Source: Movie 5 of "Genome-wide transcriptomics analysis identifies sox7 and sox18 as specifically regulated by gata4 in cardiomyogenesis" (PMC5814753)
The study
The authors use Xenopus laevis animal cap explants, a pluripotent stem-cell-like tissue steered towards heart muscle by Activin, to study how GATA and SoxF transcription factors act in heart muscle differentiation. Genes are knocked down with morpholinos (MOs).

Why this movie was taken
It is one of a set comparing movement of explants that were uninjected, or given Activin alone, Activin with control MO, or Activin with sox7 MO, sox18 MO or both. Here, embryos were injected at the one-cell stage with activin βB mRNA and sox7 MO; the explants were filmed at control stage 45. Many separate explants lie in one field, one panel, in ordinary colour light on a dark background, with no fluorescent marker. The methods give a Leica M60 microscope with a Leica MC 170 HD camera for movies. The caption says examples come from 40 explants, 3 independent experiments. Frame interval and scale are not given.

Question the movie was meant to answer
Do explants with sox7 MO show rhythmic movement, in which explants and how strongly, and what shape are they?

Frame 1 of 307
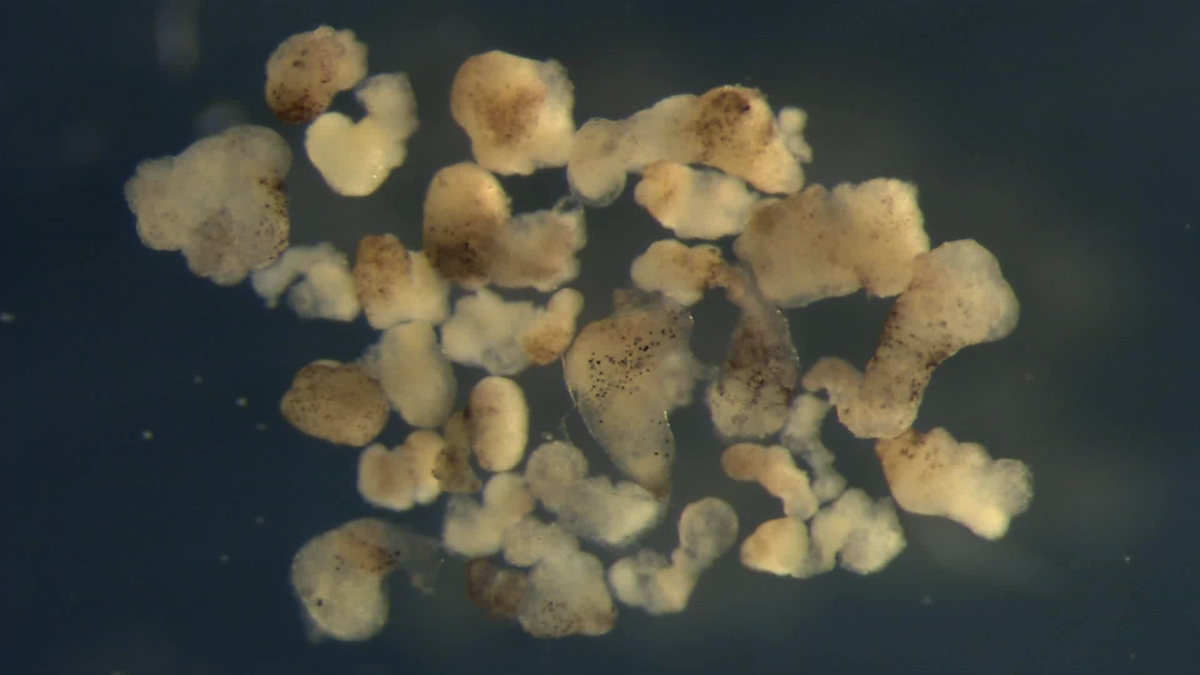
Each explant began as blastula ectoderm, the animal cap, which left alone would form little more than ciliated epidermis. Here the cells have translated injected activin βB mRNA, and Activin acts through Smad2 to turn them toward mesoderm and endoderm, including heart muscle at suitable doses. Cardiomyocytes that mature and couple electrically should contract together, spontaneously and rhythmically, with no nerve or circulation needed. The sox7 morpholino blocks production of Sox7, a SoxF transcription factor, so beating tests whether cells can still reach working heart muscle without it.

By control stage 45, when a sibling tadpole's heart has long been beating, the explants have diversified. Some remain compact ovals, while many are lobed, constricted or elongated; the elongation probably records earlier convergent extension of Activin-induced mesoderm. Opaque cream tissue is probably still rich in yolk, the explants' only food. Several explants have thin, translucent walls, notably the large central one, suggesting epithelium around a fluid-filled space. Brown patches may be inherited animal-pole pigment, and the discrete dark spots may be pigment cells, though neither is marked. No shape here identifies heart muscle, and one still cannot show beating: that needs repeated local shortening and relaxation, distinct from drift driven by epidermal cilia.

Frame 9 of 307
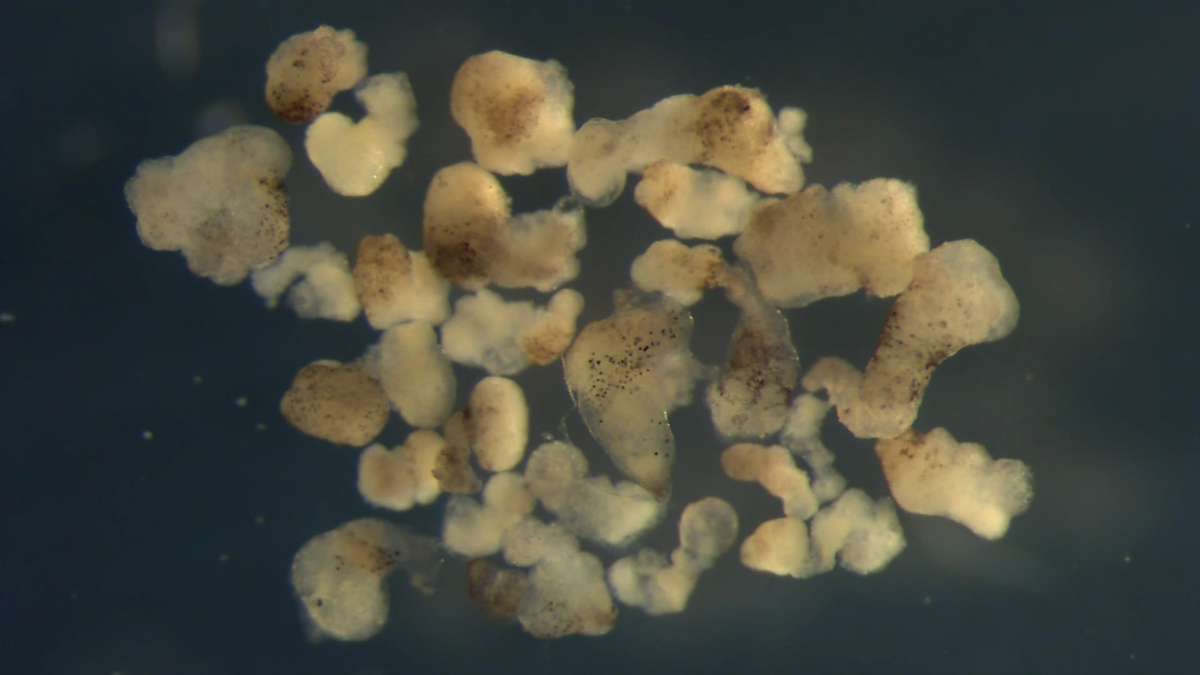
Muscle-like movement is already present, though very faint. The explant with a translucent, balloon-like head on a bent neck eases smoothly in one direction, by less than 1% of its length, as tissue would if it were relaxing after a pull that ended about when filming began. A small two-lobed cream explant nearby gives a slighter twitch, and one corner of the large, blocky tan explant begins to be drawn at the end of the interval.

The thin-walled central explant and the elongated one at the edge of the group do not deform, so the movements belong to single explants and are not a shift of the whole dish. That makes local contraction the best explanation: cilia would carry or turn an explant, whereas these pieces bend within themselves. A few partial movements are not yet a rhythm, and skeletal muscle, which Activin can also induce, could twitch once. Heart muscle would be supported by the same explant repeating the same pull at even intervals.

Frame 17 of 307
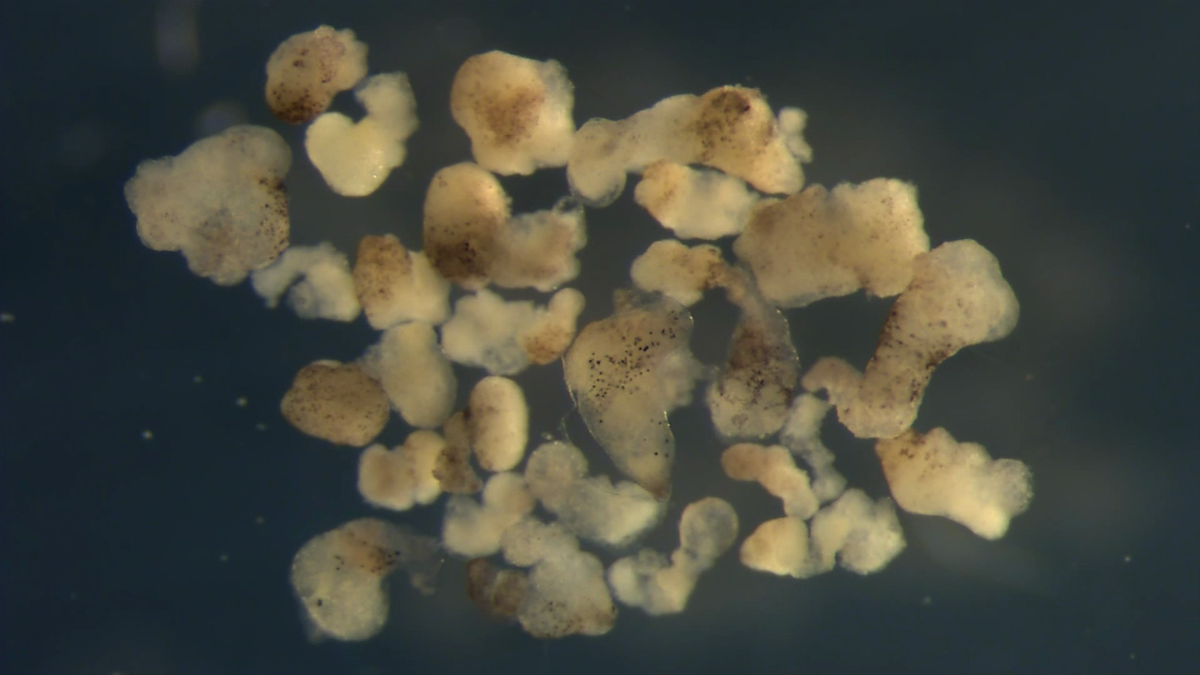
The blocky tan explant contracts at one corner: the corner is pulled to its limit at about frame 12 and has begun to recoil by frame 17, while the rest of the explant barely moves. The pull is therefore confined to a small patch, as expected if only part of this mixed, Activin-induced tissue became contractile. The notched edge beside that corner is still at rest.

Two other explants start to move as well. A lobed cream explant with a mottled brown tip begins to swing that tip, and a bent, two-lobed explant on the far side of the central one begins to flex. The balloon-headed explant is still relaxing. These explants act at different moments, so each is probably driven from within and not by a shared jolt. Particles in the medium keep their places, which also argues against a current. The speckled oval at the edge of the group has started to slide toward its pale neighbour, by far less than 1% of its length, in a steady drift unlike the quick local pulls.

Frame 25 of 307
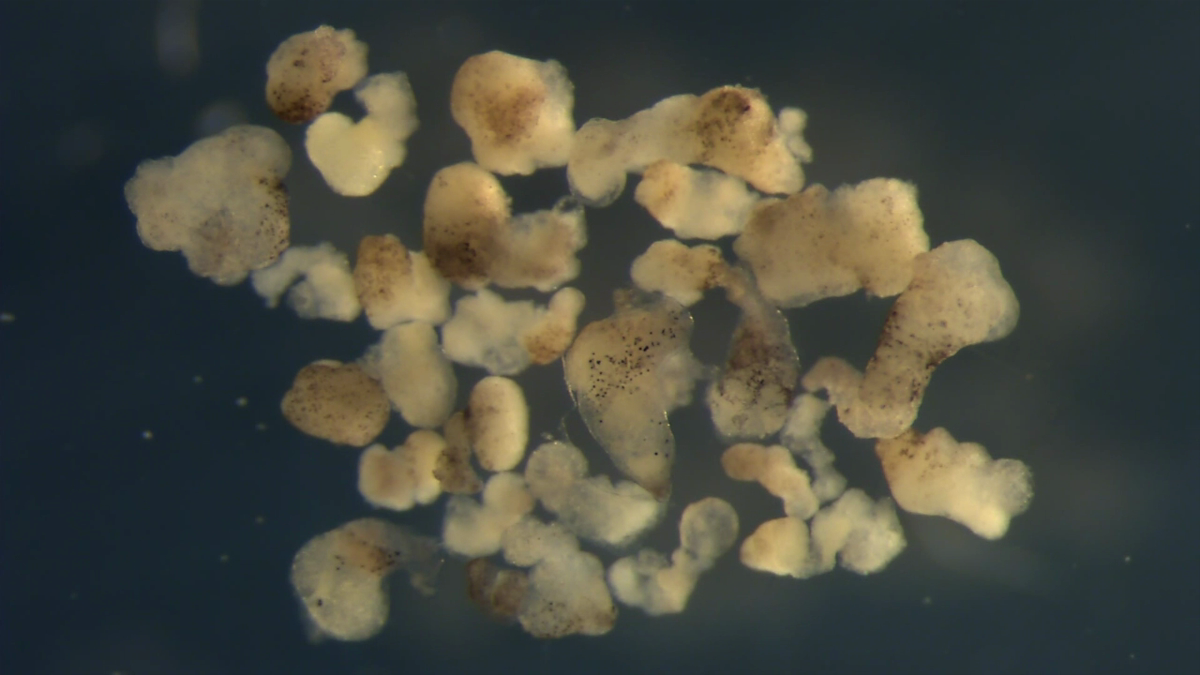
The blocky tan explant now makes the strongest contraction so far. The tissue at the notch in its edge is pulled inward within about four frames, by roughly 2 to 3% of the explant's depth, and is still held in at the end of the interval. It moves about ten frames after the neighbouring corner did. Excitation may therefore have spread slowly from one contractile patch to the next, although two separately active patches would look the same after a single beat.

The mottled tip of the lobed cream explant and the bent two-lobed explant also reach their full pull, and the pale explant touching the blocky one shows a much fainter tug at its tip. The elongated and thin-walled central explants stay still, so contraction is present in some explants and absent, or too weak to show, in others. Contractile tissue has clearly formed in this sox7 morpholino group; whether it beats as heart muscle does depends on repetition.

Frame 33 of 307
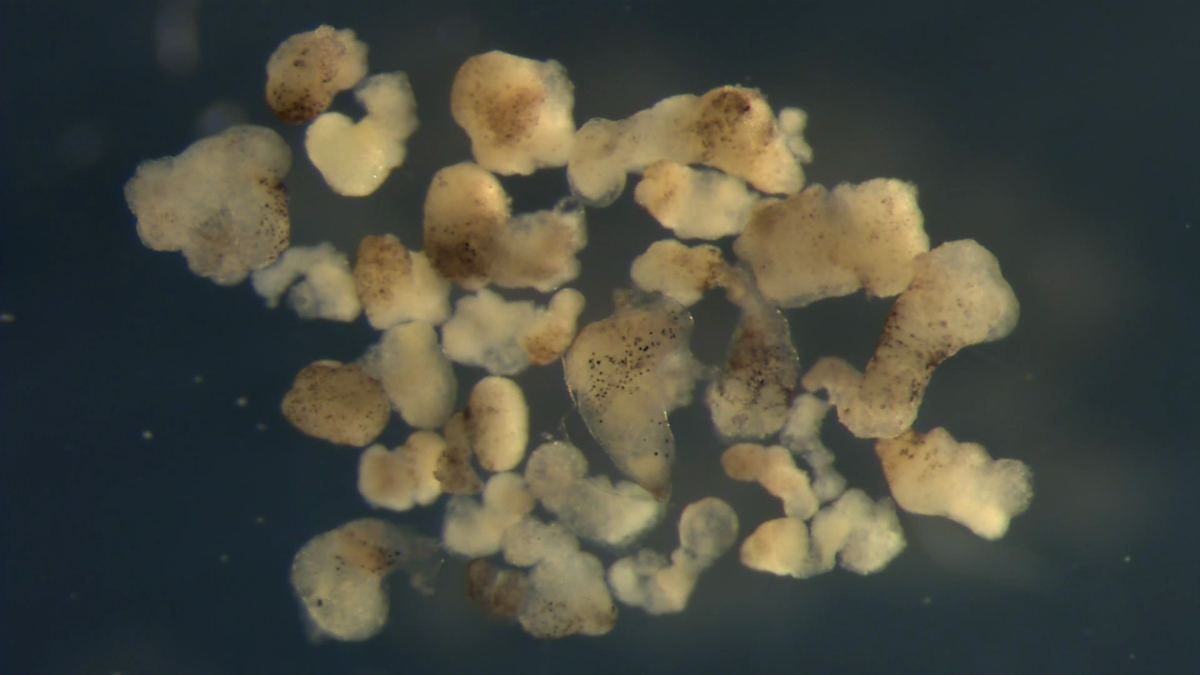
The notch of the blocky explant relaxes almost back to rest by frame 33, completing a full contraction and recovery: quick pull, short hold, quick release. The mottled tip relaxes with it, and the bent two-lobed explant lets go more slowly. Meanwhile the balloon-headed explant contracts afresh, its neck drawing in within about five frames after a long, slow relaxation. That fast pull and slower return is what muscle produces.

The right part of the two-toned explant starts to shorten as the interval ends. Some explants are therefore letting go while others pull. The pieces are electrically separate, so this lack of synchrony fits one pacemaker in each and rules out vibration of the dish, which would move them all together. The excursions remain small, about 1 to 3% of an explant, and are easily missed unless successive frames are compared closely. The still explants cannot be classed as lacking cardiomyocytes, because buried or weakly pulling cells would not move the surface.

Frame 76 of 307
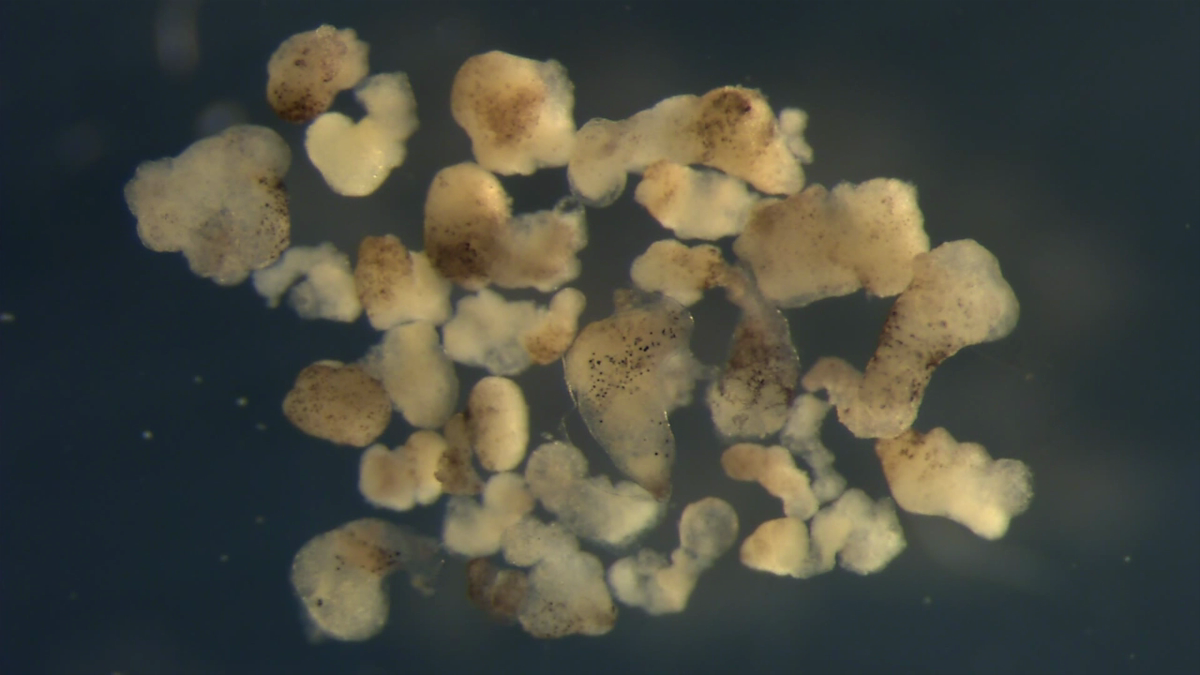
The explants' movements now repeat, so this is rhythmic beating. The notch of the blocky explant contracts again about 29 frames after its first pull, following its corner by about ten frames as before. The balloon-headed explant reaches two peaks 35 frames apart, and the mottled tip swings again after about 42. The paired lobes, the small two-lobed cream explant and the two-toned explant each pull once as well. At ordinary video rate and real-time playback, the fastest of these would be near one beat per second.

Regular, self-driven repetition at a rate particular to each explant is the behaviour of coupled cardiomyocytes with their own pacemaker, and is harder to explain by skeletal muscle twitching. No marker proves the cell type. Between beats each explant returns to its resting form, so a comparison of resting shapes would miss the beating. The thin-walled central explant and the elongated one stay quiet. The speckled oval keeps sliding steadily toward its neighbour without recoil, which is drift and not beating.

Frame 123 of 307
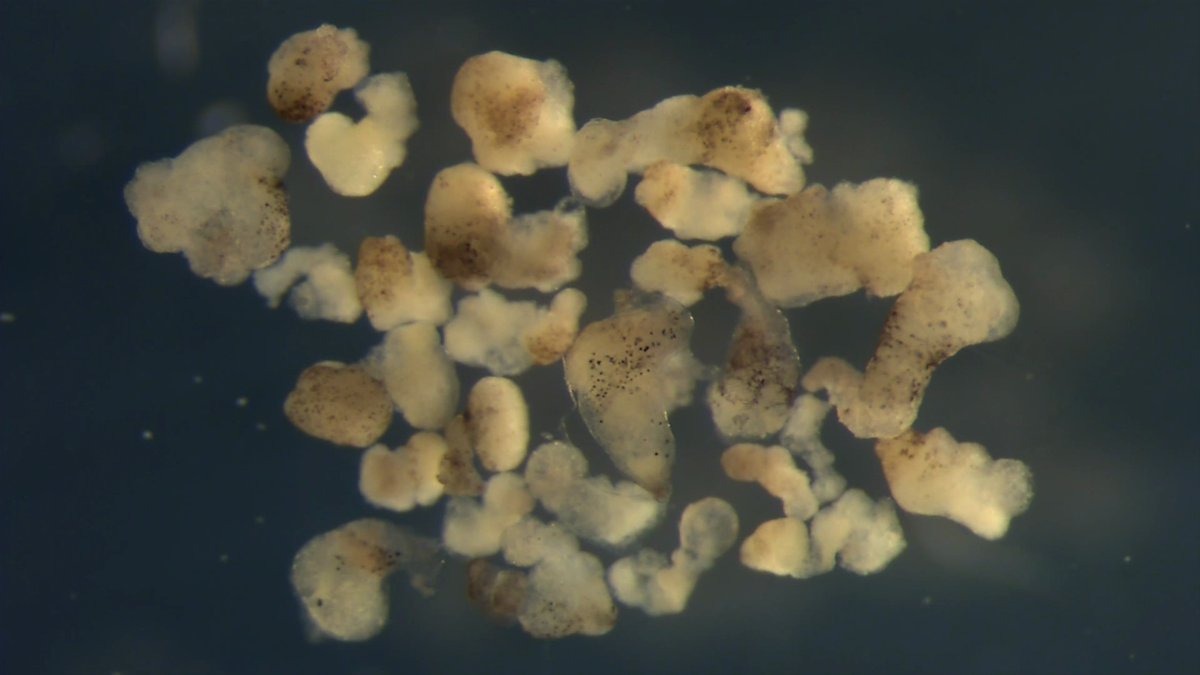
The blocky explant beats and then misses one. Its notch contracts at about frame 85, but when the neighbouring corner pulls again, peaking near frame 104, the notch does not follow and stays at rest where a beat was due near frame 114. The leading patch kept its rhythm, so the failure probably lies in passing excitation to the second patch, as in conduction block, and not in the pacemaker.

The other beating explants continue: the balloon-headed one and the mottled tip both peak near frame 106, the paired lobes near 108, the two-toned explant near 102, the small cream pair near 94 and the bent two-lobed explant near 96. They nearly coincide here only because their different periods happen to line up. The speckled oval and its neighbours meanwhile creep a little further toward the centre of the group, smoothly and with no recoil. Cilia on the epidermis could push them, or they could be settling; suspended particles stay put, which argues against a general current.

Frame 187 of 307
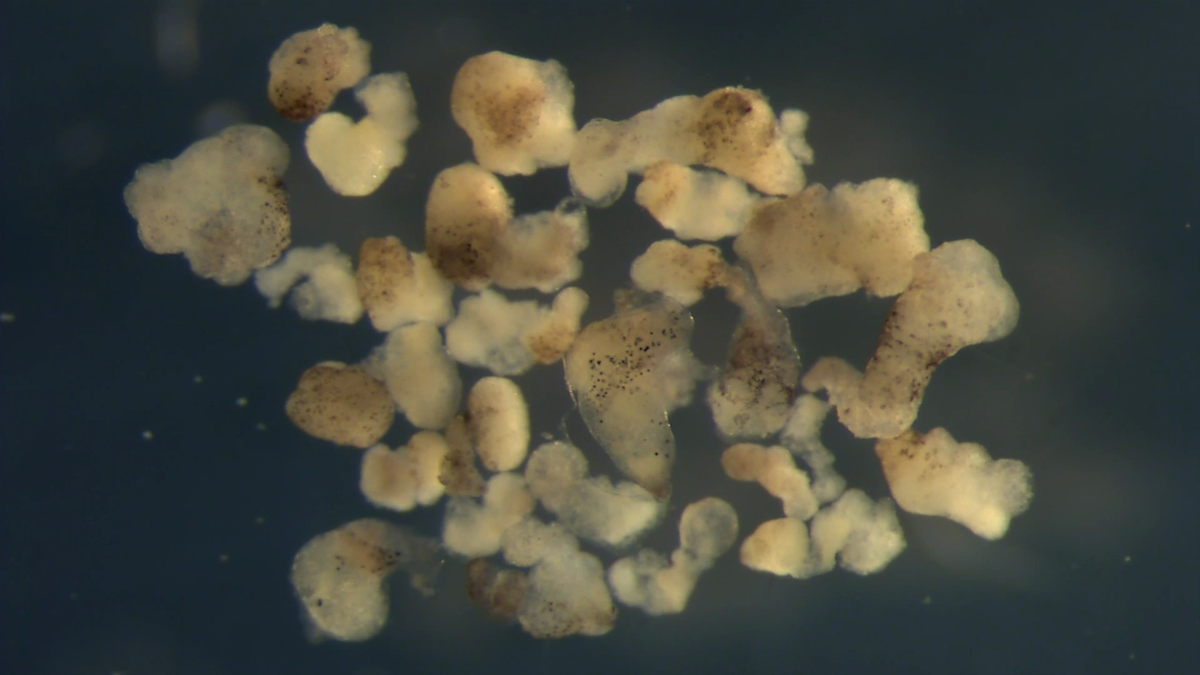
The beating explants keep their separate rhythms. The blocky explant's notch, silent at its last due beat, follows its corner again and contracts near frames 143 and 176, about 33 frames apart. The balloon-headed explant beats every 35 frames, the mottled tip about every 40 and the small cream pair about every 42. The paired lobes, the two-toned explant and the bent explant pull only once each here, near frame 170. A spread of intrinsic rates is expected when each piece of tissue has its own pacemaker cells.

The speckled oval, its pale neighbour, the paired lobes and the left half of the two-toned explant also creep further toward the large central explant, and a separate pigmented explant at the upper edge drifts too. This slow displacement carries beating and quiet members alike, and explants on the opposite side of the group stay put. Cilia, weak local flow or settling could cause it. In the paired lobes and the two-toned explant the two motions add: a slow slide with a quick local pull on top of it.

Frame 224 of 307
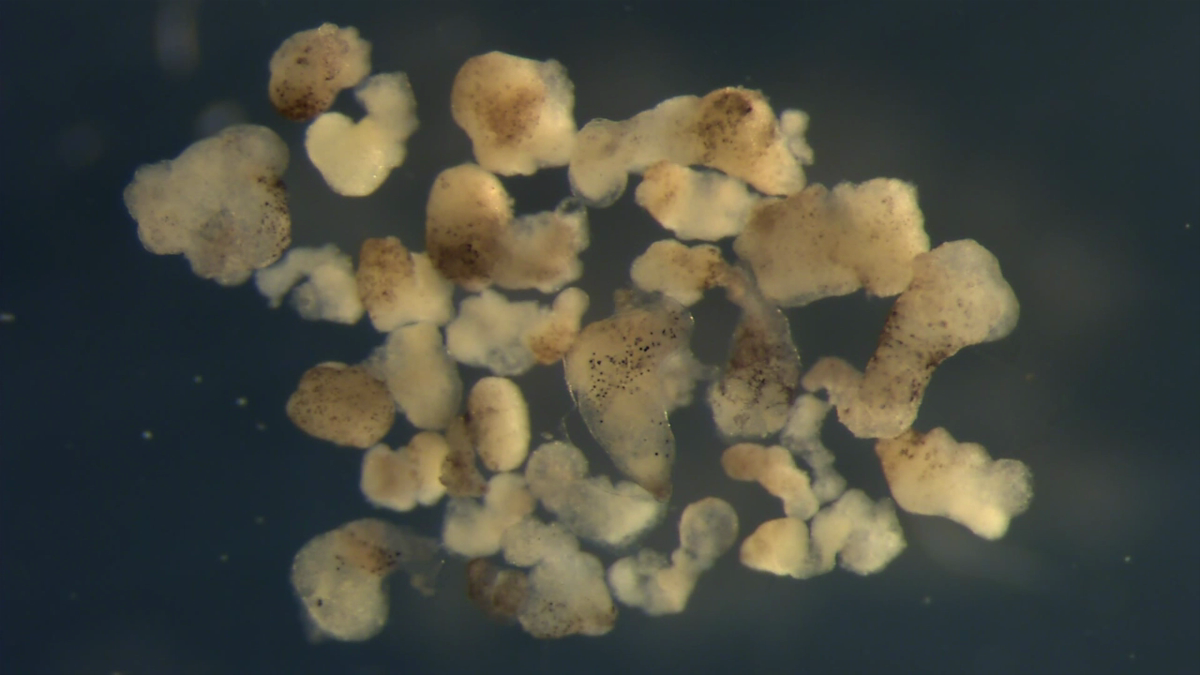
The explants go on beating through this short interval. The blocky explant's corner contracts near frame 196 and its notch near 206, the balloon-headed explant peaks near 212, and the mottled tip relaxes from a pull at the start and is contracting again by the end. At frame 224 several are caught mid-contraction together: the mottled tip, the small cream pair, the paired lobes and the bent two-lobed explant. Each has reached this point on its own schedule, so the overlap is not evidence of coupling between them.

The pulls are the same size as before, about 1 to 3% of an explant, so the muscle shows no sign of tiring. The speckled oval and its neighbours also continue to creep toward the centre of the group, only slightly slower than before. Touching explants are not simply being dragged by a beating member, because the slide is smooth while the beats come and go. The central, narrow-necked and elongated explants still show no beat of their own.

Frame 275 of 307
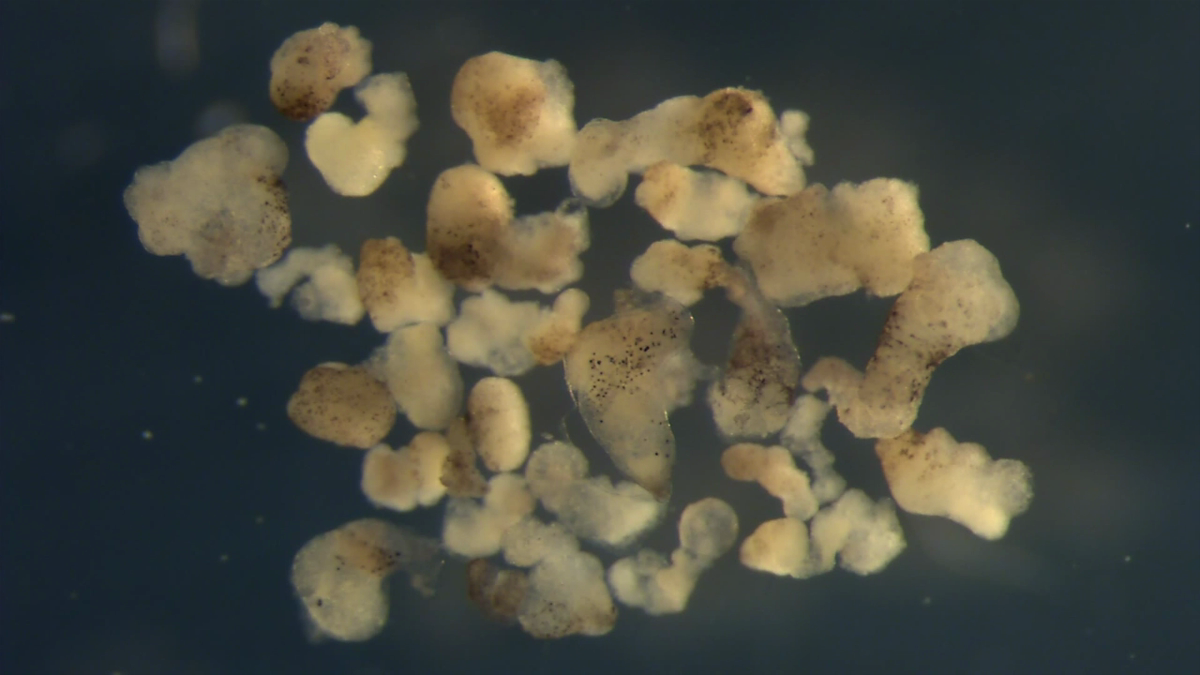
The blocky explant drops a second beat. Its notch contracts near frame 237, yet after the next corner pull, near frame 257, the notch stays at rest where a beat was due near 267. In the run since the first miss, four notch beats followed four corner pulls and the fifth failed, while the corner never paused. The delay from corner to notch also grew slightly over that run, from about seven to nearly nine frames. A lengthening delay that ends in a dropped beat resembles a weak conduction path that tires and then fails, although the change is barely above the frame spacing.

Elsewhere the balloon-headed explant peaks near frame 246, the mottled tip near 226 and 263, the two-toned explant near 236, and the paired lobes and the bent explant near 228. The strength of the beats is unchanged. So cardiomyocyte-like tissue persists in several sox7 morpholino explants, but its pull stays local and modest. The speckled oval's slow creep also continues.

